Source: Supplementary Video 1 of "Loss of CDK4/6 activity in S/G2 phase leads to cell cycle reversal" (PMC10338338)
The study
The authors use live-cell imaging and automated single-cell tracking of cultured human cells to test how mitogen signalling and CDK4/6 activity affect CDK2 activity and cell fate once a cell has passed the restriction point.

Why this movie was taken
It is the vehicle control (DMSO), for comparison with cells given a CDK4/6 inhibitor. MCF-10A cells (non-transformed breast epithelium) express three markers, shown side by side: CDK2 sensor (green, left; it moves from nucleus to cytoplasm as CDK2 activity rises), APC/C degron reporter (red, middle; degraded when APC/C is active, so it accumulates when APC/C is off) and H2B-mTurquoise (blue, right; nuclei). A white arrow marks the tracked cell, kept near the centre; any further arrows mark its descendants. Below, CDK2 activity (green, left axis) and APC/C activity (red, right axis) are plotted over time, from -12 h to about 28.6 h. DMSO was added at 0 h (dashed line), during S/G2. 204 frames, about 12 min apart judging by the axis. Each image box is 60 µm wide.

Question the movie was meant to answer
How do CDK2 and APC/C activity change over time in a DMSO-treated cell, and what does the cell do?

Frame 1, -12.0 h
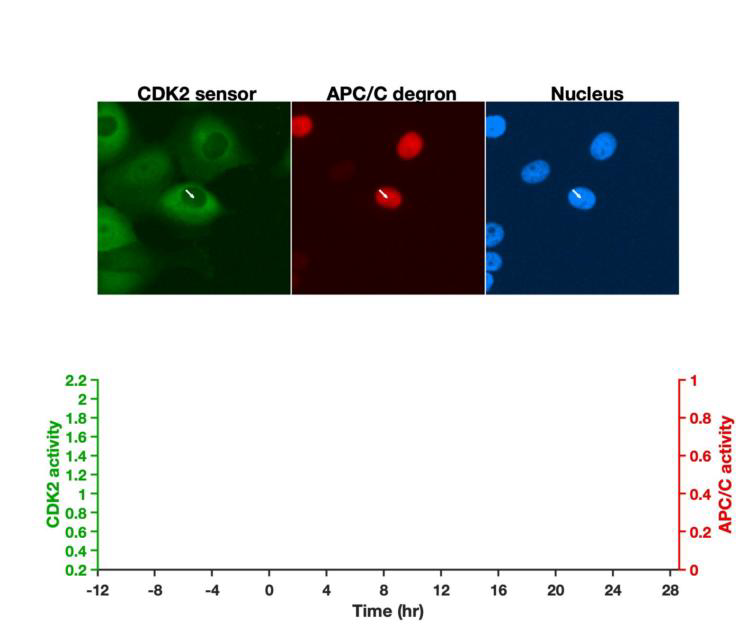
These MCF-10A cells commit to division through linked switches. In outline, from other work, mitogen signalling drives cyclin D-CDK4/6 to phosphorylate Rb, which frees E2F to induce cyclins E and A and so activate CDK2. CDK2 can then help keep Rb phosphorylated, and CDK2 and Emi1 shut off APC/C-Cdh1 near S-phase entry. With APC/C off, cyclin A and geminin-type substrates build up until mitosis, when APC/C reactivates and clears them. The experiment asks whether a cell past the restriction point still needs mitogen and CDK4/6 signalling to sustain CDK2 and reach mitosis. This vehicle control shows the course with CDK4/6 uninhibited.

The tracked cell already appears committed: it excludes the CDK2 sensor from its nucleus into the cytoplasm, so CDK2 is active, and its nucleus is full of APC/C degron reporter, so APC/C is off. Its H2B-marked chromatin is still in a smooth, oval interphase nucleus, which together suggests S or G2. A neighbour shares this state, while another has little degron and a more even sensor, as expected in G1 or quiescence, so the culture is asynchronous. DMSO is 12 h away; this cell may well divide first, making the S/G2 cell at 0 h its daughter, but that is a guess.

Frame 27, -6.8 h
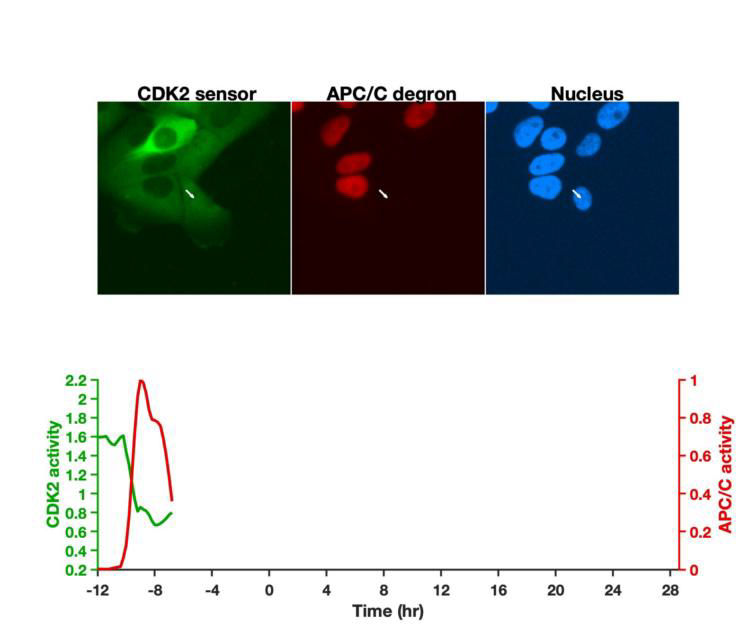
The tracked cell divides, and the arrow now follows a daughter in early G1, confirming the earlier guess. The mother was therefore probably in G2 at -12 h. By -9.6 h her H2B-marked chromatin has condensed and the degron reporter has spread through the whole cell, as expected after nuclear envelope breakdown. She rounds up by -9.4 h, and by -9.2 h two chromatin masses lie in two separating cells whose degron is fading. By -9.0 h it is almost gone. APC/C has evidently become active from anaphase and destroyed its substrates, probably including cyclins A and B.

The plotted CDK2 fall and APC/C rise begin at about -10.2 h, while her nucleus is still intact, so smoothing probably makes the curves run ahead, and envelope breakdown then mixes both reporters. The early swap may therefore not be true activity change. The daughter's CDK2 reading bottoms near 0.7 and then climbs to 0.8. In other MCF-10A work, CDK2 that starts rising soon after mitosis marks daughters with CDK4/6 already active, heading for another cycle after a short G1 (PMC7213986). APC/C activity reads about 0.4, but her nucleus shows no clear degron yet, so S-phase entry is not established.

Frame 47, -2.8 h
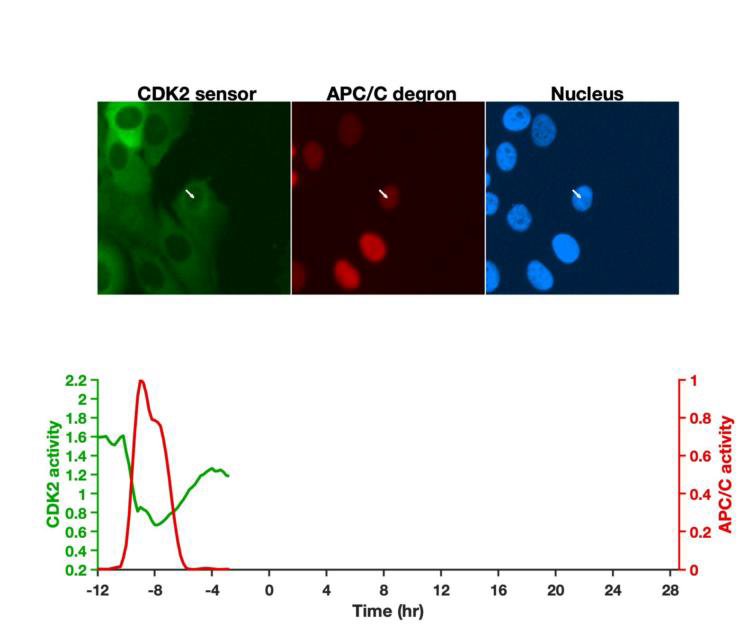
The daughter shuts off APC/C and keeps building CDK2 activity, so she has very probably entered S phase after a G1 of only about 3 h, with no quiescent pause. APC/C activity reaches zero near -5.8 h. The degron reporter becomes faintly visible in her nucleus from about -5.4 h and slowly brightens, as expected when synthesis continues but destruction has stopped. This resolves the earlier uncertainty over APC/C, though DNA replication itself is not labelled.

Her CDK2 was already rising before APC/C was fully off, consistent with cyclin E-CDK2 helping to inactivate Cdh1 while Emi1 accumulates. Stabilised cyclin A probably then supports CDK2. Activity reaches about 1.27 at -4 h, then levels off near 1.2, a dip too small to suggest exit.

Her sister, whose dim, mottled nucleus stays beside her after the division, gains degron at about the same time. Another neighbour passes through mitosis: its chromatin condenses and its degron disperses by -4.0 h, a plate-like bar forms by -3.8 h, and at -3.4 h it is rounded with a smaller chromatin mass and fading degron. By -3.2 h an interphase-like nucleus without degron remains, the destruction expected when APC/C-Cdc20 acts.

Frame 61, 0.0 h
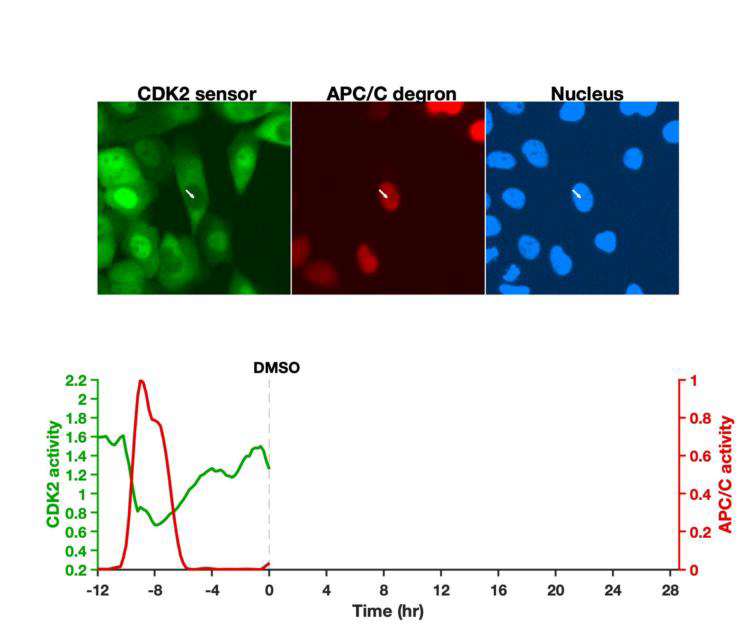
The daughter progresses through S phase, possibly toward G2, with APC/C still off and CDK2 activity building again, so she enters the DMSO test already past APC/C inactivation. The degron reporter slowly brightens in her nucleus until just before 0 h, as synthesis outpaces destruction. CDK2 activity climbs from about 1.2 to 1.5 by -0.6 h, probably as stabilised cyclin A accumulates, which confirms the earlier plateau was not an exit.

CDK2 then reads about 1.27 at 0 h, while APC/C ticks up to about 0.03. The background of all three channels jumps at 0 h, and degron brightens at once in her and her sister, so treatment disturbed the imaging and that last step is not pure accumulation. The CDK2 dip starts just before the line, probably because the curve is smoothed across the disturbance; her nucleus still excludes the sensor and keeps its degron, so this is not yet a reversal.

Neighbours complete the cycle she is heading through. One has condensed chromatin at -1.4 h and separated masses at -1.0 h. Another separates its chromatin by 0 h with diffuse degron remaining, while several small nuclei nearby already lack degron and retain the sensor, as expected in early G1.

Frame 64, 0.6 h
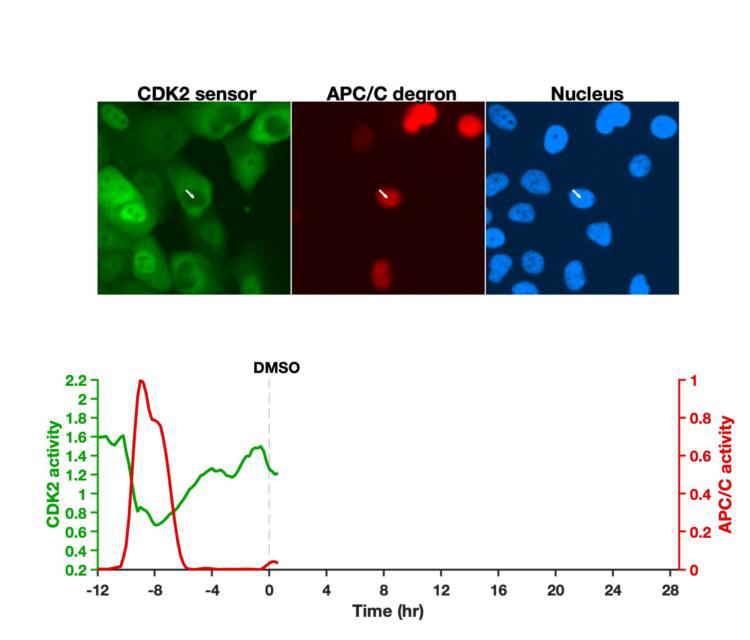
The daughter holds her S/G2 state through the vehicle addition. Her CDK2 reading eases from about 1.27 to 1.2 and then flattens, while APC/C peaks near 0.04 and starts back down. Her nucleus still excludes the sensor and keeps its degron, so she shows no sign of leaving the cycle; full APC/C reactivation would have cleared the reporter. She and a neighbour also change from spindle-shaped to broader, so handling during DMSO addition probably perturbed the cells mechanically. The brighter background at 0 h fades only partly in the degron channel, so altered imaging conditions could contribute to the dip and the bump as well.

A nearby pair shows what real APC/C activity does. At 0 h their chromatin is compact and irregular with diffuse degron around it; the degron fades by 0.2 h and is gone by 0.4 h, as the chromatin expands into interphase-like nuclei. They are completing mitotic exit.

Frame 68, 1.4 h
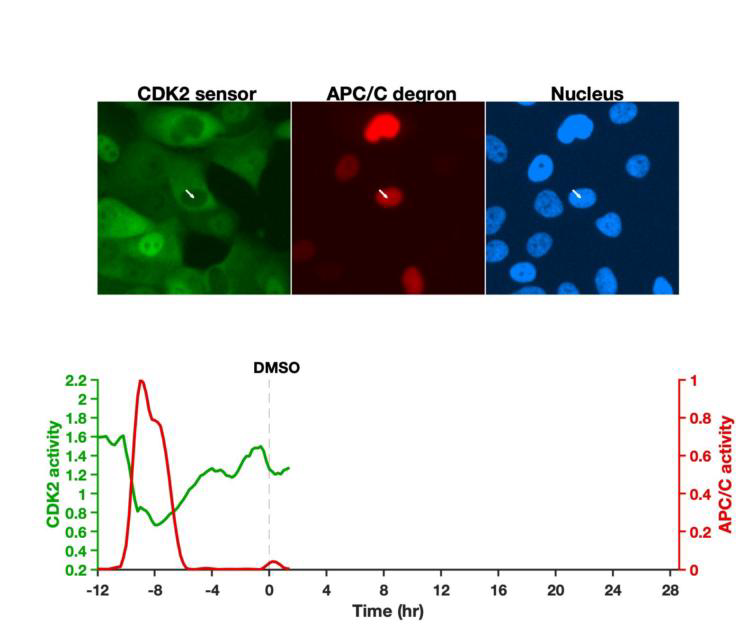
The daughter recovers from the disturbance around DMSO addition and stays in S/G2. APC/C activity falls from about 0.04 back to zero, and her nucleus keeps its degron throughout, so the bump was never a real reactivation. CDK2 activity turns upward, from about 1.2 to 1.27, with the sensor still excluded from her nucleus. This supports a brief handling or measurement effect over an exit from the cycle, although CDK2 has not regained its peak of about 1.5. In other work, CDK4/6 keeps the Rb relatives p107 and p130 inactivated after the restriction point, which permits cyclin A2 transcription and so supports CDK2 (PMC10692125). Here CDK4/6 is uninhibited, so that supply probably continues while inactive APC/C spares cyclin A from destruction; none of these is measured.

A neighbour above her, with a smooth nucleus, gains degron steadily from a faint start, and another nucleus farther away becomes faintly positive. Both are probably moving into S phase as APC/C shuts off, so the vehicle has not blocked cell-cycle entry in the surrounding culture.

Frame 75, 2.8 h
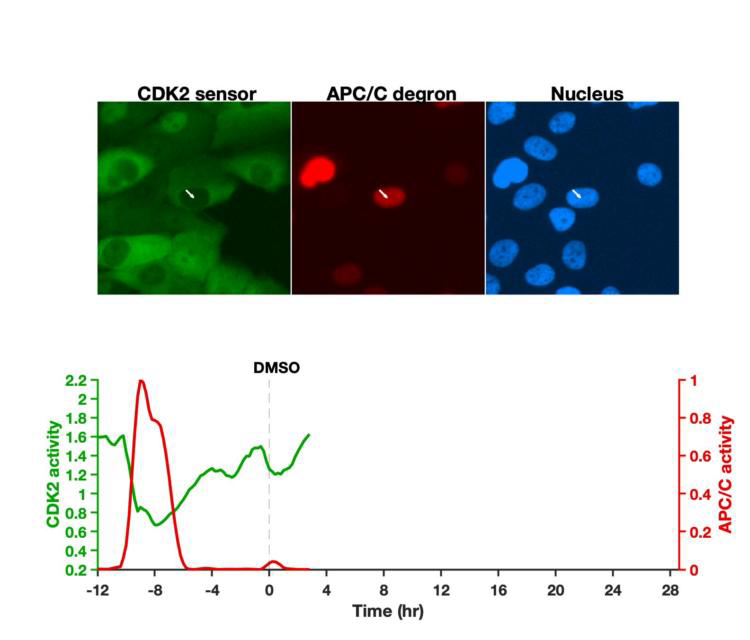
The daughter resumes building CDK activity with APC/C fully off, the course expected of a cell moving through S phase toward G2. Her CDK2 reading climbs from about 1.27 to 1.62, fastest after about 1.6 h. It passes her pre-DMSO peak of 1.5 and matches the level her mother held shortly before mitosis. This further supports the dip around treatment being transient.

APC/C activity stays at zero and her nucleus retains its degron, so cyclin A is probably still protected and accumulating. Falling Wee1 and rising Cdc25 activity could add to the climb by removing inhibitory phosphates from CDK2. In other work, DHB-type CDK2 sensors also respond to CDK1 late in the cycle, so part of the rise could be CDK1. Her chromatin remains in an oval interphase nucleus, so mitosis has not begun.

A neighbour farther away, barely degron-positive at 1.4 h, gains slightly more, consistent with recent APC/C inactivation and S-phase entry in vehicle.

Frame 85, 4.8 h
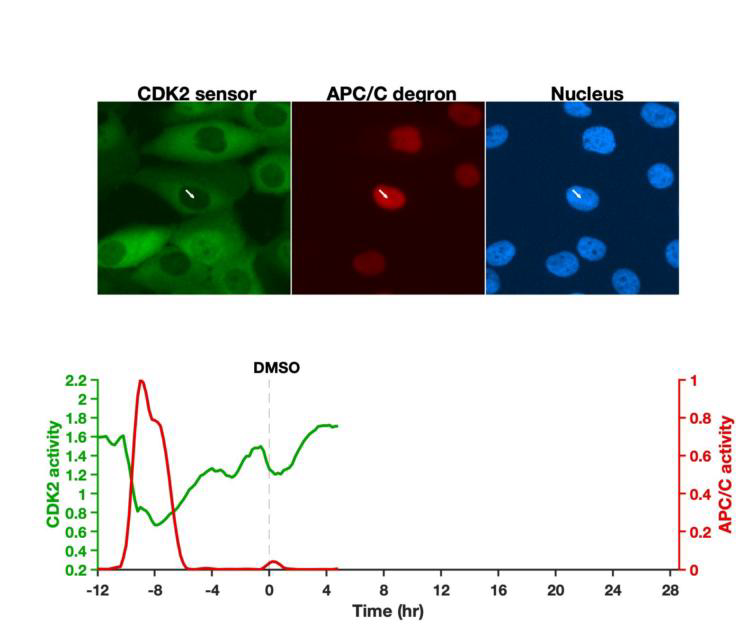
The daughter settles at a high CDK activity without dividing, the state expected in late S or G2. Her CDK2 reading rises from about 1.62 to 1.72 by roughly 3.8 h, then holds, slightly above her mother's pre-mitotic plateau of about 1.6. The sensor stays out of her nucleus and her degron brightens, in line with APC/C activity at zero. She has kept APC/C off for about 10 h, long enough for most of an S phase, though replication is not measured. The plateau could reflect Wee1-type inhibition balancing cyclin A supply, or a sensor near its maximum response. Her smooth oval nucleus shows no mitotic condensation.

The right-hand neighbour clearly gains degron, strengthening the case for S-phase entry in vehicle. Another, degron-positive with the sensor excluded, changes from a lobed to a rounder nucleus with grainier chromatin and blurrier degron edges by 4.8 h; it may be approaching mitosis. Cells beside the daughter migrate away, as MCF-10A cells do in sparse culture.

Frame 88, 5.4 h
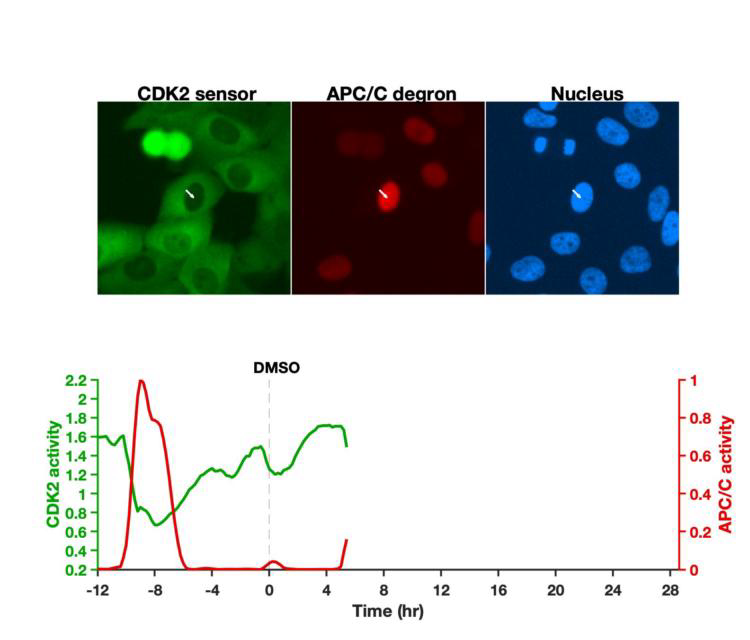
The daughter is probably at the threshold of mitosis, but she has not yet entered it visibly. Her body draws in from a spindle to a more compact shape, and her chromatin looks smoother and brighter, which may be early rounding and condensation. Her CDK2 reading drops from about 1.7 to 1.5 and APC/C rises to about 0.16, yet her nucleus still excludes the sensor and holds bright degron. True APC/C reactivation should be dimming that degron, so the curves are probably smoothed and anticipate a coming division; her mother's curves also turned shortly before hers.

The neighbour suspected of nearing mitosis shows the sequence: chromatin condenses and both reporters spread through the cell by 5.0 h as the nuclear envelope breaks down, a metaphase plate forms by 5.2 h, and by 5.4 h sister chromatids have separated and the cell is cleaving. Its degron dims at anaphase, as expected once the spindle checkpoint releases APC/C-Cdc20, which destroys securin and cyclin B.

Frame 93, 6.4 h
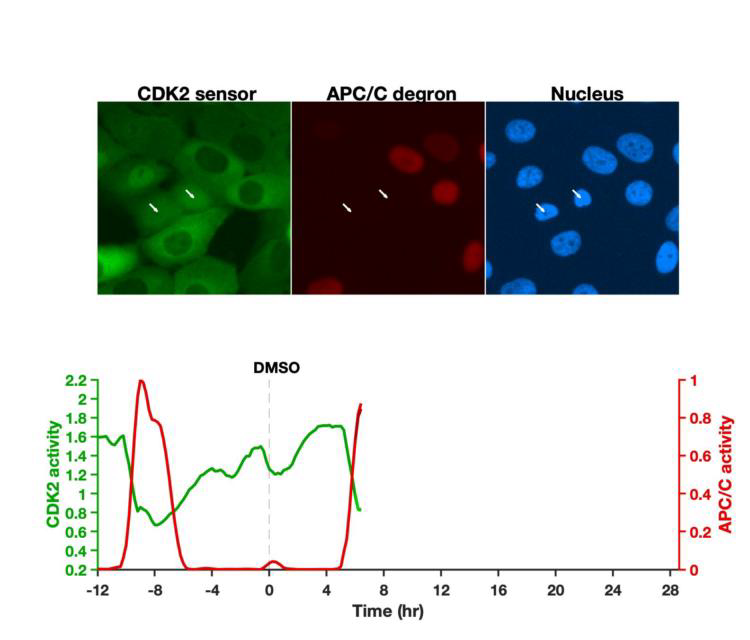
The daughter completes mitosis about 6 h after vehicle addition, so her commitment ends in division, roughly 15 h after her own birth. Her nucleus is still intact at 5.6 h. By 5.8 h her chromatin is condensed, her body has rounded and both reporters fill the cell, showing that the nuclear envelope has broken down, probably driven by cyclin B-CDK1. Her chromosomes form a narrow, plate-like bar at 6.0 h. By 6.2 h two chromatin masses have separated into two cells and the degron has almost vanished, as expected when checkpoint release lets APC/C-Cdc20 act, with Cdh1 taking over later.

APC/C already reads about 0.5 at 5.8 h while degron still fills the cell, which supports the view that smoothing makes the curves run ahead. At 6.4 h both daughters are flattening, with APC/C near 0.85 and CDK2 near 0.8, but their fate is open. The earlier neighbour's progeny have rebuilt nuclei, one clearly retaining the sensor, as in low-CDK2 early G1.

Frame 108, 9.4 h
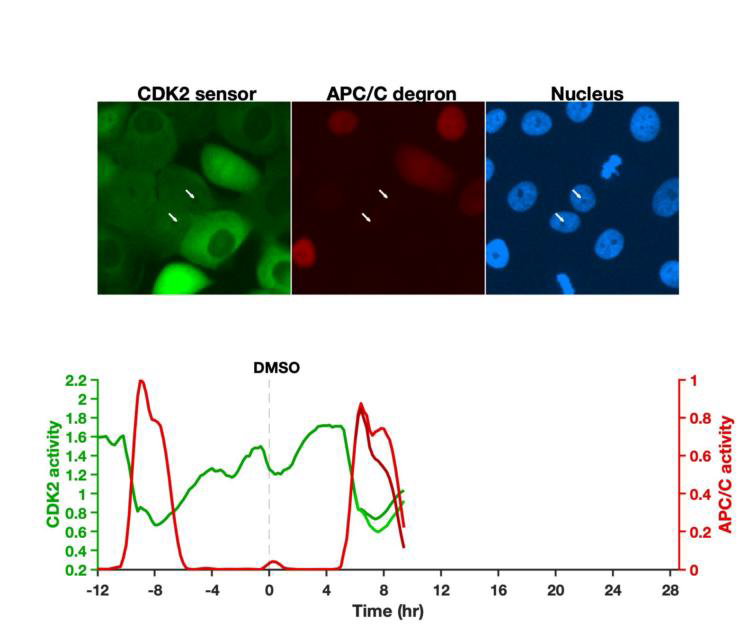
Both daughters leave mitosis and move quickly back toward S phase, so neither takes a quiescent pause so far. Their chromatin decondenses into oval nuclei with visible nucleoli by 7.4 h. CDK2 activity bottoms near 0.6 in one and 0.73 in the other around 7.5 h, then climbs to about 0.92 and 1.03. APC/C activity falls from about 0.87 to 0.22 and 0.12, fastest after about 8.4 h. Neither nucleus shows clear degron yet, so S-phase entry is near but not established. The rise in CDK2 before APC/C is off repeats their mother's course; probably growth signalling and CDK4/6 in vehicle keep Rb phosphorylated, letting cyclin E-CDK2 build up. The sisters differ modestly, perhaps through unequal inheritance of cyclin D or p21.

A neighbour with bright degron through 8.8 h enters mitosis by 9.4 h, with condensed chromosomes and both reporters spread through the cell. Two others steadily gain degron, so the culture keeps cycling.

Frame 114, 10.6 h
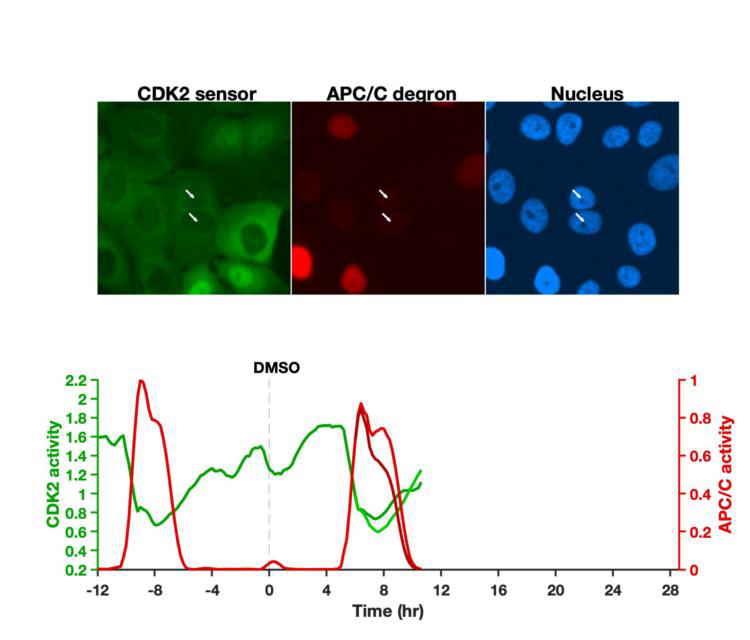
Both daughters have now very probably entered S phase, about 4 h after their birth and without a quiescent pause. Their APC/C activity falls from about 0.22 and 0.12 to near zero. Faint degron becomes visible in both nuclei from about 10.0 h, settling the uncertainty in my last note, although DNA replication is not labelled. The sisters also trade places in CDK2 activity: the one that lagged climbs steadily from about 0.92 to 1.24, while the other pauses near 1.05 before reaching 1.1. The early difference between them therefore did not set different fates. The pause resembles their mother's plateau and probably reflects cyclin A only beginning to build up.

Neighbours keep dividing in vehicle. The cell with dispersed degron compacts its chromosomes at 9.6 h and separates them by 9.8 h, when its degron vanishes; its progeny re-form interphase nuclei. A second cell goes from a metaphase-like bar to separated chromatin over the same interval, but shows no clear degron even at 9.4 h, perhaps because it expresses little reporter.

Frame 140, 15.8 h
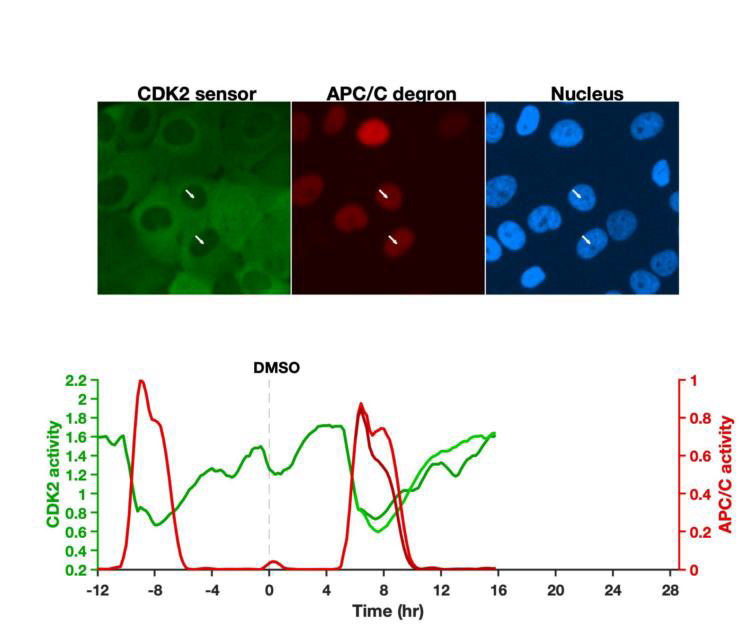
Both daughters advance through S phase, possibly toward G2, keeping APC/C off while CDK activity builds. Degron brightens steadily in both nuclei and the sensor is now clearly excluded from them. One sister climbs smoothly from about 1.24 and slows near 1.6. The other reaches about 1.3, dips to 1.2 near 13 h, then catches up at 1.62. APC/C stays near zero, so the dip is not an exit; their mother fluctuated similarly before DMSO. Probably both accumulate cyclin A at slightly different rates. They approach her pre-mitotic plateau of 1.7, but oval nuclei show no condensation.

A neighbour forms a metaphase-like plate at 12.4 h without detectable degron. Since its nucleus excluded the sensor beforehand, this supports low reporter expression, so absent degron alone need not mean G1. Beside the daughters, its probable progeny later retain the sensor in their nuclei, consistent with early G1. Another neighbour, with bright degron at 10.6 h, is dividing at 11.4 h as its degron fades, leaving two degron-free nuclei by 12.4 h.

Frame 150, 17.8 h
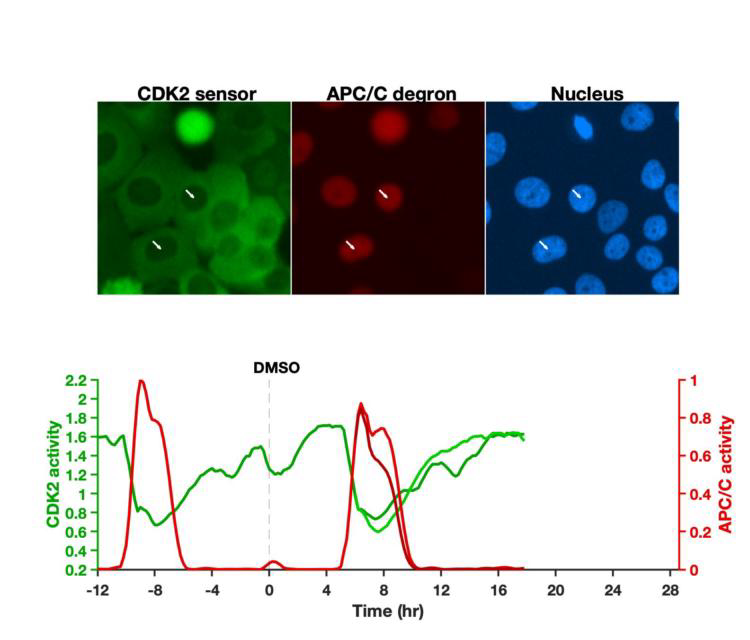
Both daughters hold in late S or G2, with CDK activity now at a plateau and APC/C still off. Their CDK2 readings converge near 1.6, so the earlier lag has disappeared. Both nuclei keep their degron and exclude the sensor. Their mother paused at a similar plateau, near 1.7, before dividing, so they are probably finishing replication or building cyclin B-CDK1 while Wee1 and checkpoint signalling restrain mitosis. A sensor near its maximum response could also hide further rises. One reading slips slightly at 17.8 h, but the nuclei remain intact, so this does not yet indicate mitosis or exit.

The brightly degron-positive neighbour above them does enter mitosis. Its nucleus is intact at 17.2 h; by 17.4 h its chromatin is condensed and irregular, and both reporters spread through the cell after envelope breakdown. By 17.8 h the cell has rounded and its chromosomes form a metaphase-like plate. Degron persists, suggesting that the spindle checkpoint still restrains APC/C-Cdc20.

